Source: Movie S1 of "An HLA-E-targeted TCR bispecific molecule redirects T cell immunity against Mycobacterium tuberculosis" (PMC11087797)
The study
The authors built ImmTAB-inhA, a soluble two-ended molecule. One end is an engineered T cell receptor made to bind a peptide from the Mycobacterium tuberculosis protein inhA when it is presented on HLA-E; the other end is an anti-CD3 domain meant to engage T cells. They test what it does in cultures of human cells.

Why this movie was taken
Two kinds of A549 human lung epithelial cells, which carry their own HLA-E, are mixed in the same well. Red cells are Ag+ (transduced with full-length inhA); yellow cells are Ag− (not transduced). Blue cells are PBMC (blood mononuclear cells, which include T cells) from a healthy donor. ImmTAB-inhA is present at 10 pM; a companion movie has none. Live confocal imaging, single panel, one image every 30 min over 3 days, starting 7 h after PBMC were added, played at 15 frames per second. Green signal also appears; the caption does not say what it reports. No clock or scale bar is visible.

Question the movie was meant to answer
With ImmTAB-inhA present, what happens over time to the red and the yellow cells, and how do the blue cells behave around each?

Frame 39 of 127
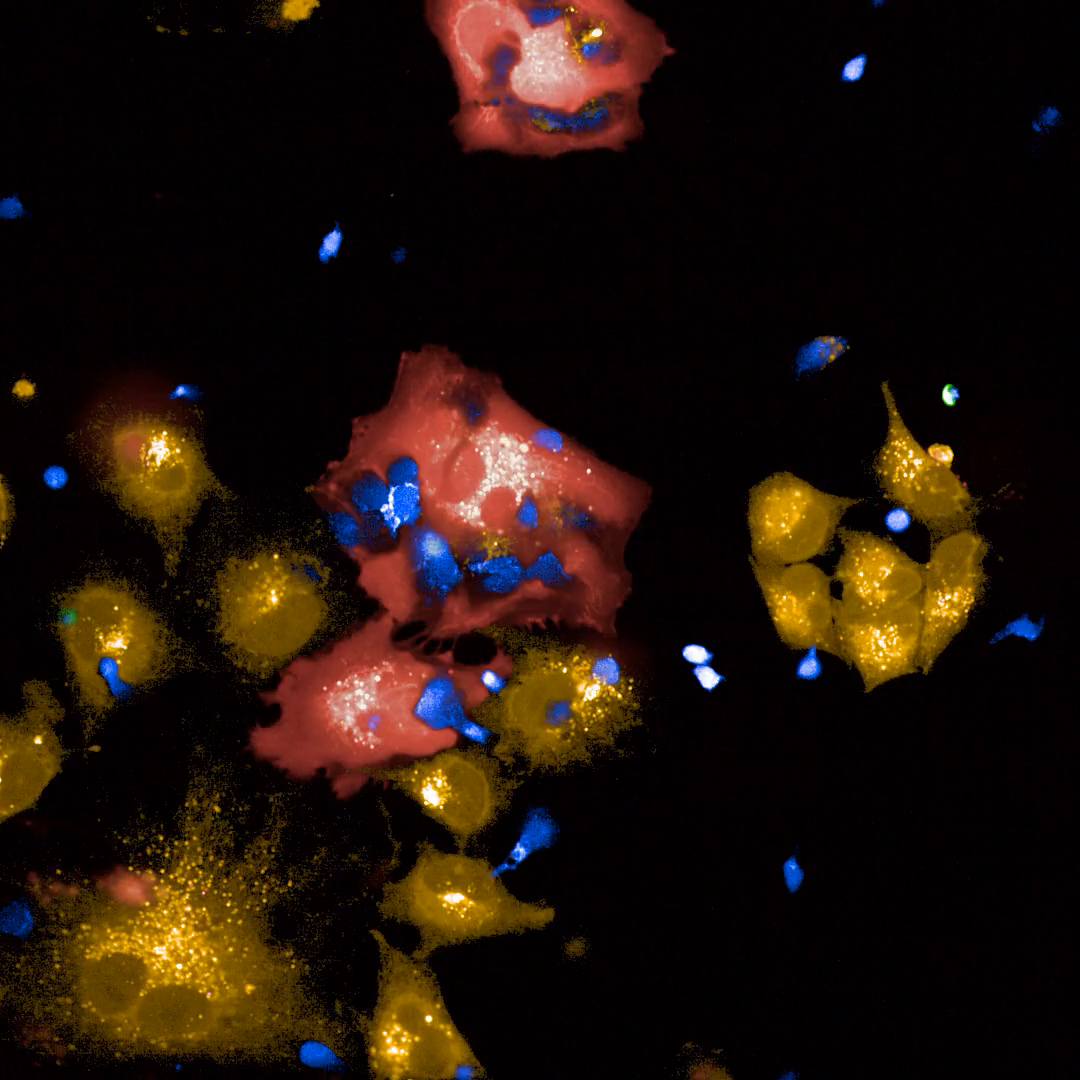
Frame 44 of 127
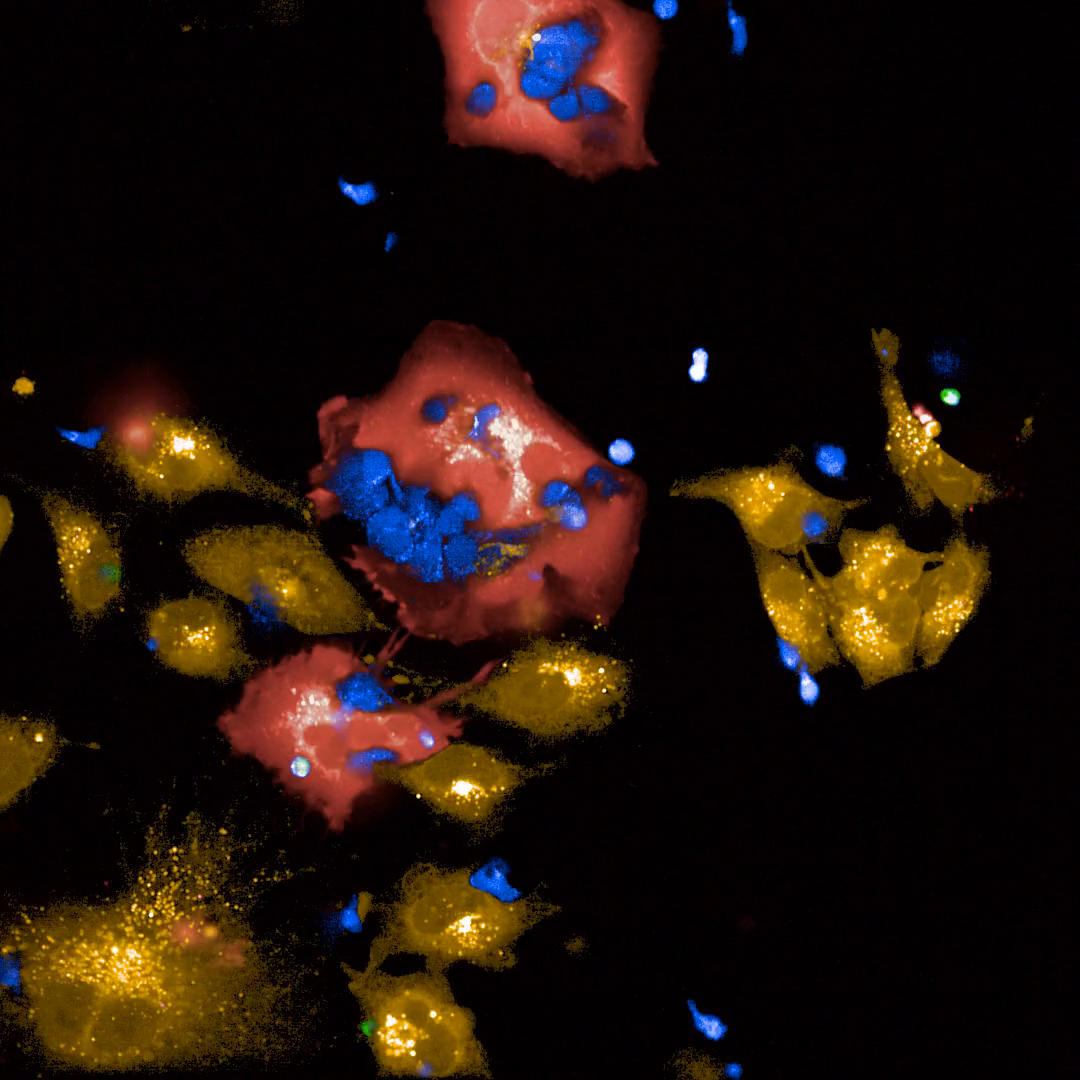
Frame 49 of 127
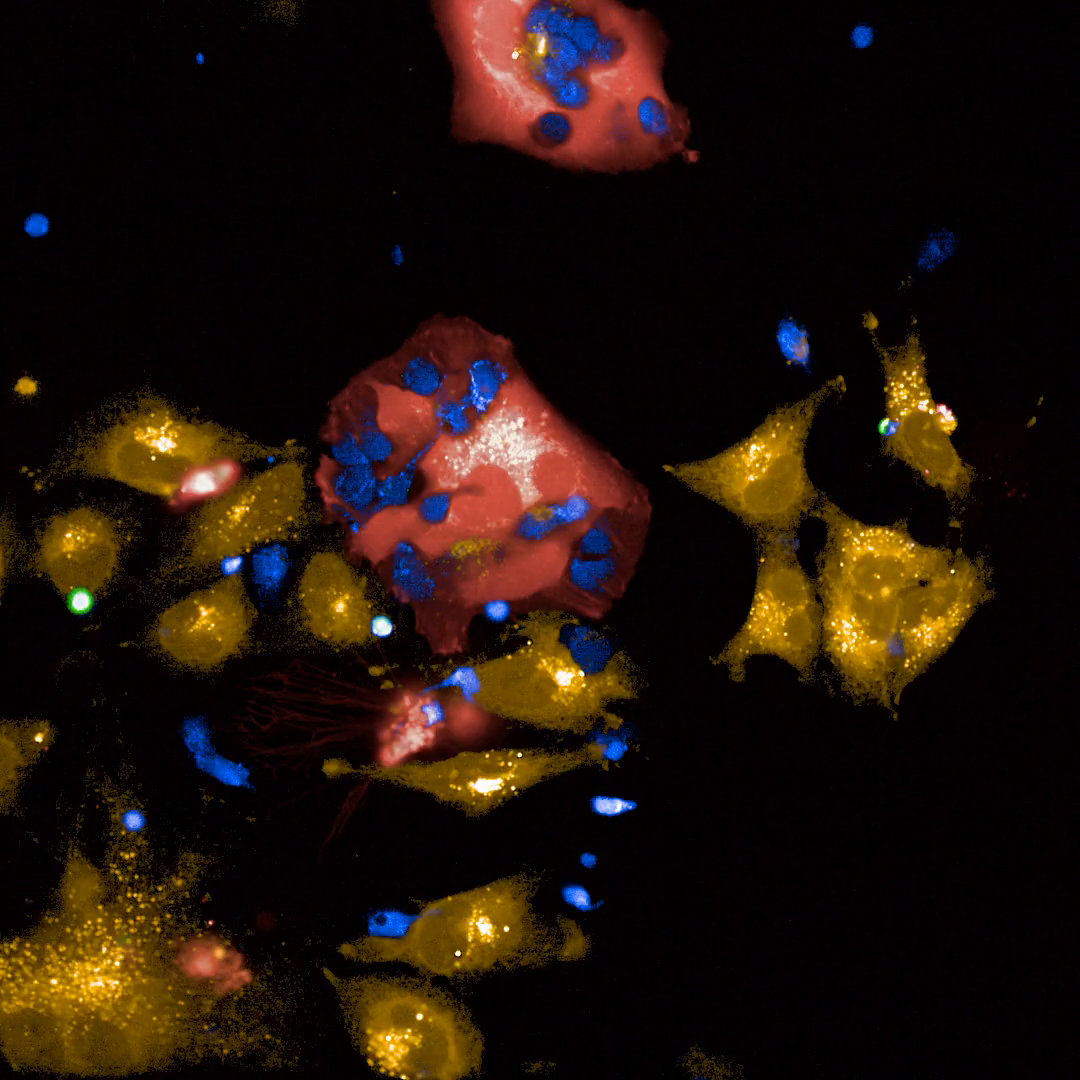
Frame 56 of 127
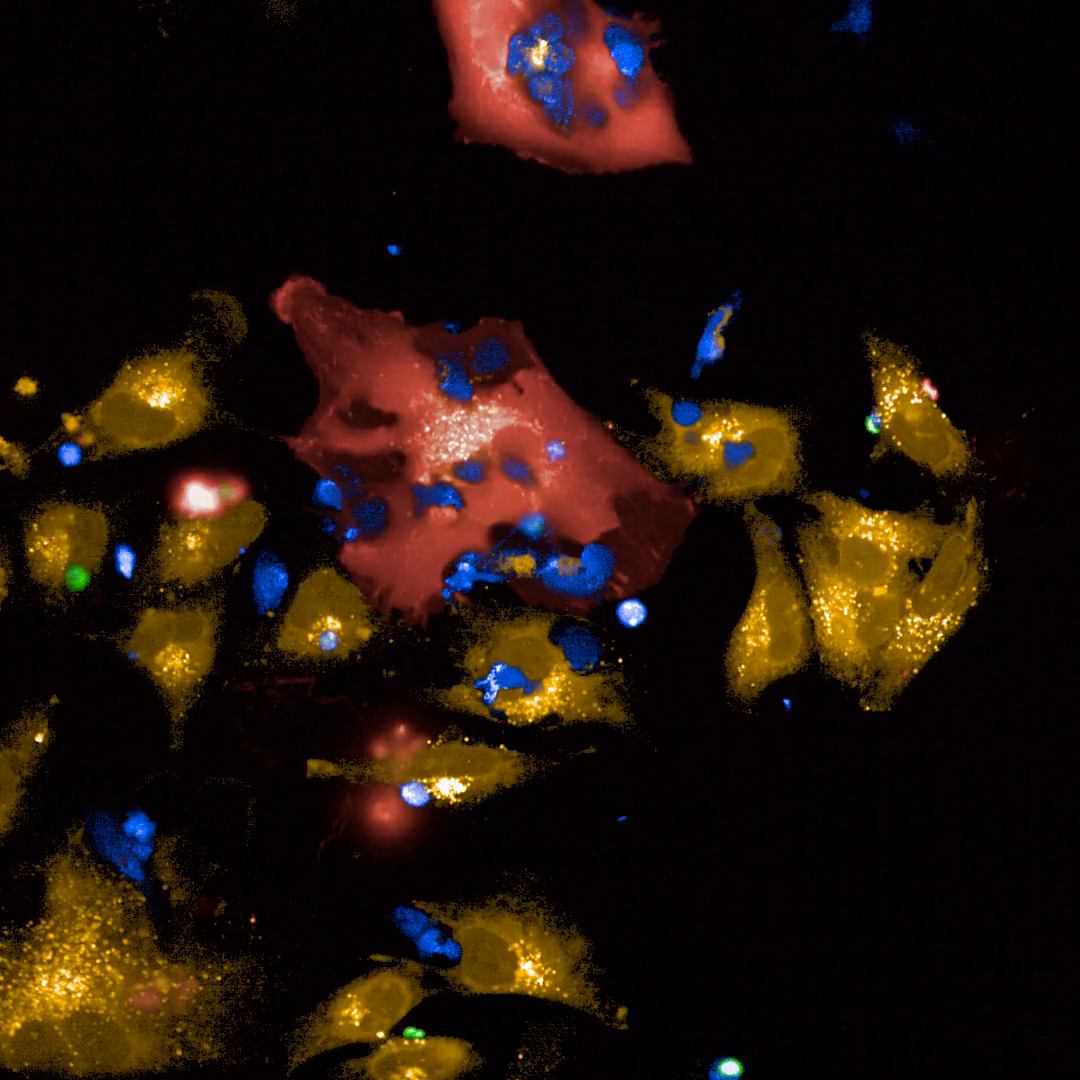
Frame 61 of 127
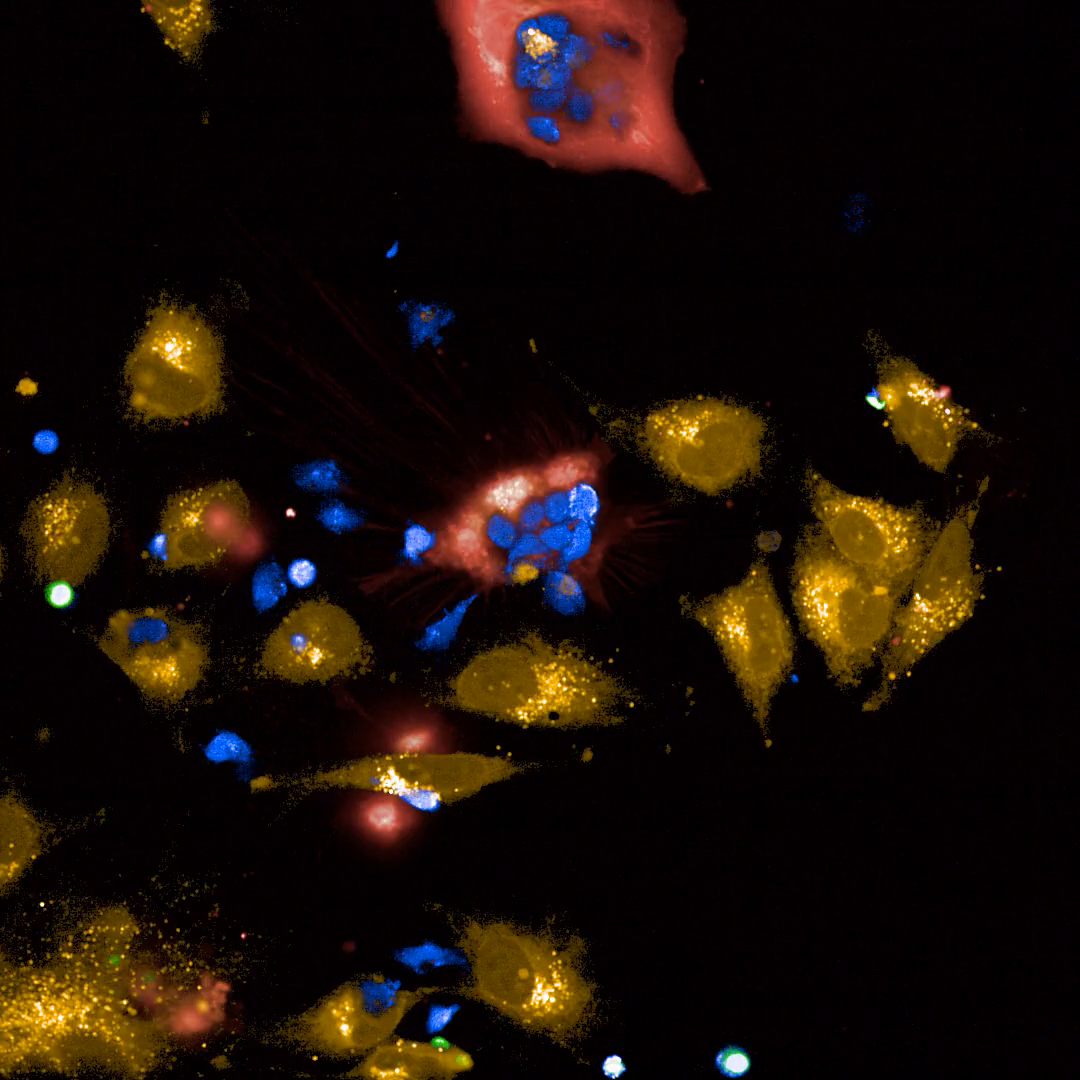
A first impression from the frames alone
A PBMC clump stays organised around a body carrying Ag− label and outlasts its Ag+ target. From about frames 39-43, PBMC on the top Ag+ cell form a rosette around a small bright body with the Ag− label. The body is still central at frames 58-90. After the target collapses (between frames 98 and 99), PBMC remain around it to frame 126, about 14 h later. PBMC over the large central Ag+ cell, whose clump had no comparably bright core, rearranged and thinned within hours of its death. A clump held only by ImmTAB bridges should loosen once the antigen-bearing surface fails. Persistence suggests a second kind of cohesion, possibly a monocyte or macrophage with ingested Ag− material acting as hub through LFA-1/ICAM-1 or local cytokine. Retained debris that still displays inhA–HLA-E could also hold the T cells. The rosette and its persistence are visible; the identity of the core is inferred.

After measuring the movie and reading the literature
Blood cells linger around a dye-filled cell
At one site in one movie, blood cells ringed a body loaded with the neighbouring cells' dye; much of the ring left before the target cell underneath died, and the three or four cells still there mostly stayed to the end, as did about a third of the blood cells elsewhere.

What cannot be tested comes first: there is no cell-type stain, z-stack, purified T cell arm or adhesion block, and only one rosette in one movie. S2 is no control, since its PBMC largely vanish and few targets die.

The top Ag+ cell collects PBMC from about frame 23. Among them a blue-cell-sized body gathers yellow granules, then shows a compact saturated core ringed by about six to eight PBMC at frames 58-76. Yellow is the dye of the Ag- cells. The body keeps a changing granular fringe after the target collapses at frame 99. That suits a living phagocyte, but its identity is inferred.

"Stays organised" is only partly right. Blue coverage within 70 px was 0.32 at frames 55-79, fell to 0.16 at 80-98 while target and core were intact, and was 0.19, 0.28 and 0.21 after death. So the ring loosened before death, and a smaller group was left or re-formed. Late on, the core lies against the image edge.

The contrast with the central Ag+ cell is real: coverage fell from about 0.4 to 0.1 or less within 1-1.5 h of collapse. That clump also held a dimmer yellow-loaded cell.

Does a hub hold the rest? Evidence is mixed. With one-to-one tracks starting at frames 99, 100 and 101, 4/4, 3/3 and 4/5 objects near the core lasted to at least frame 124, against 10/36, 11/34 and 11/35 elsewhere. Density after death was at or above every other cell-centred disc in three of three frames. These favour some local retention and correct my first view that persistence was simply generic. Against a strong hub: persistence also occurs in isolated cells; the central site kept 1/2, 1/1 and 3/5 objects over the same span; half the ring left while the core was unchanged; and other loaded cells had only 0-2 neighbours, with an excess over unloaded cells in three sampled frames and none in the other three. PBMC also slowed across the field.

Fig 6B shows the rosette and the later spot, marked as target apoptosis; the retrieved text does not discuss it. T cell-monocyte adhesion is known (PMC6592685), as are T cell clusters near myeloid cells and macrophage uptake of target label. What is new is one example on a bispecific-treated target. The best reading is a dye-laden phagocyte among slow PBMC gathered at a kill site; a hub with its own hold remains possible. CD14/CD3 staining, and purified T cells against whole PBMC over many sites, would decide.

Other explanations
1. Phagocyte hub with its own hold on T cells (LFA-1/ICAM-1 or cytokine), about 0.25. For: excess persistence and density beside the core, partial regain at 108-117. Against: the ring halved at 80-98 with the core unchanged. Other loaded cells: in 6 frames, 18 loaded-object sightings (repeat views of a few cells) had 0-2 neighbours within 60 px wherever listed away from the core. Means for loaded against unloaded: 2.0/0.88, 1.0/0.43, 1.4/0.63 at frames 89, 96, 104 (favours a weak effect; some pairs may be one split cell), but 1.0/0.91, 0.5/0.63, 1.0/0.97 at 113, 120, 124 (no effect). The classifier missed or excluded the top core in most frames, so this tests only other loaded cells.
2. Retained inhA-HLA-E on Ag+ debris bridged by ImmTAB, about 0.12. For: both kill sites keep some cells and red debris. Against: the central site lost most blue within 1-1.5 h despite debris.
3. Core is free Ag- debris or a small Ag- fragment, about 0.1. Against: shape-changing granular fringe.
4. Display, autofluorescence or bleed-through as the whole cause, <0.05; a contribution to the yellow cannot be excluded without raw channels.

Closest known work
Nearest: PMC6592685 (passages opened), T cell:monocyte complexes in human PBMC with LFA-1/ICAM-1 polarised at the interface in 30 of 105 imaged doublets. Same: T cell-monocyte adhesion without active TCR signalling. Differs: blood doublets, no target cell or rosette.
PMC6143661 (passages opened): ICAM-1/LFA-1-dependent CD8 T cell clusters in mouse tumours with CD11b+ cells nearby; it reports seeing no rosetting around CD11b+ cells.
PMC3022012 (passages opened): macrophages take labelled target membrane in puncta, later in large compartments; PKH26 transfer needed the antibody.
PMC13593617 (passages opened): ImmTACs make CTL-target couples more stable; no myeloid cells in the passages read.
PMC6962235 (abstract only): phagocytic clearance of debris.
Left as new: one example of such a ring on a bispecific-treated target, with residual cells after its death. Not a new mechanism.

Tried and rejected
First core finder jumped between objects; replaced by a locally linked tracker. Static-speck drift check failed because other cells entered the window; several cells with net 3-5 px over 26 frames exclude large late drift only. My first tracker let several starts share one track; one-to-one tracking replaced it and overturned my statement that persistence near the core was no different from elsewhere. 'The central clump had no core' weakened by a dimmer loaded cell. S2 as a negative control rejected. Loaded against unloaded neighbour counts: mixed, and small.

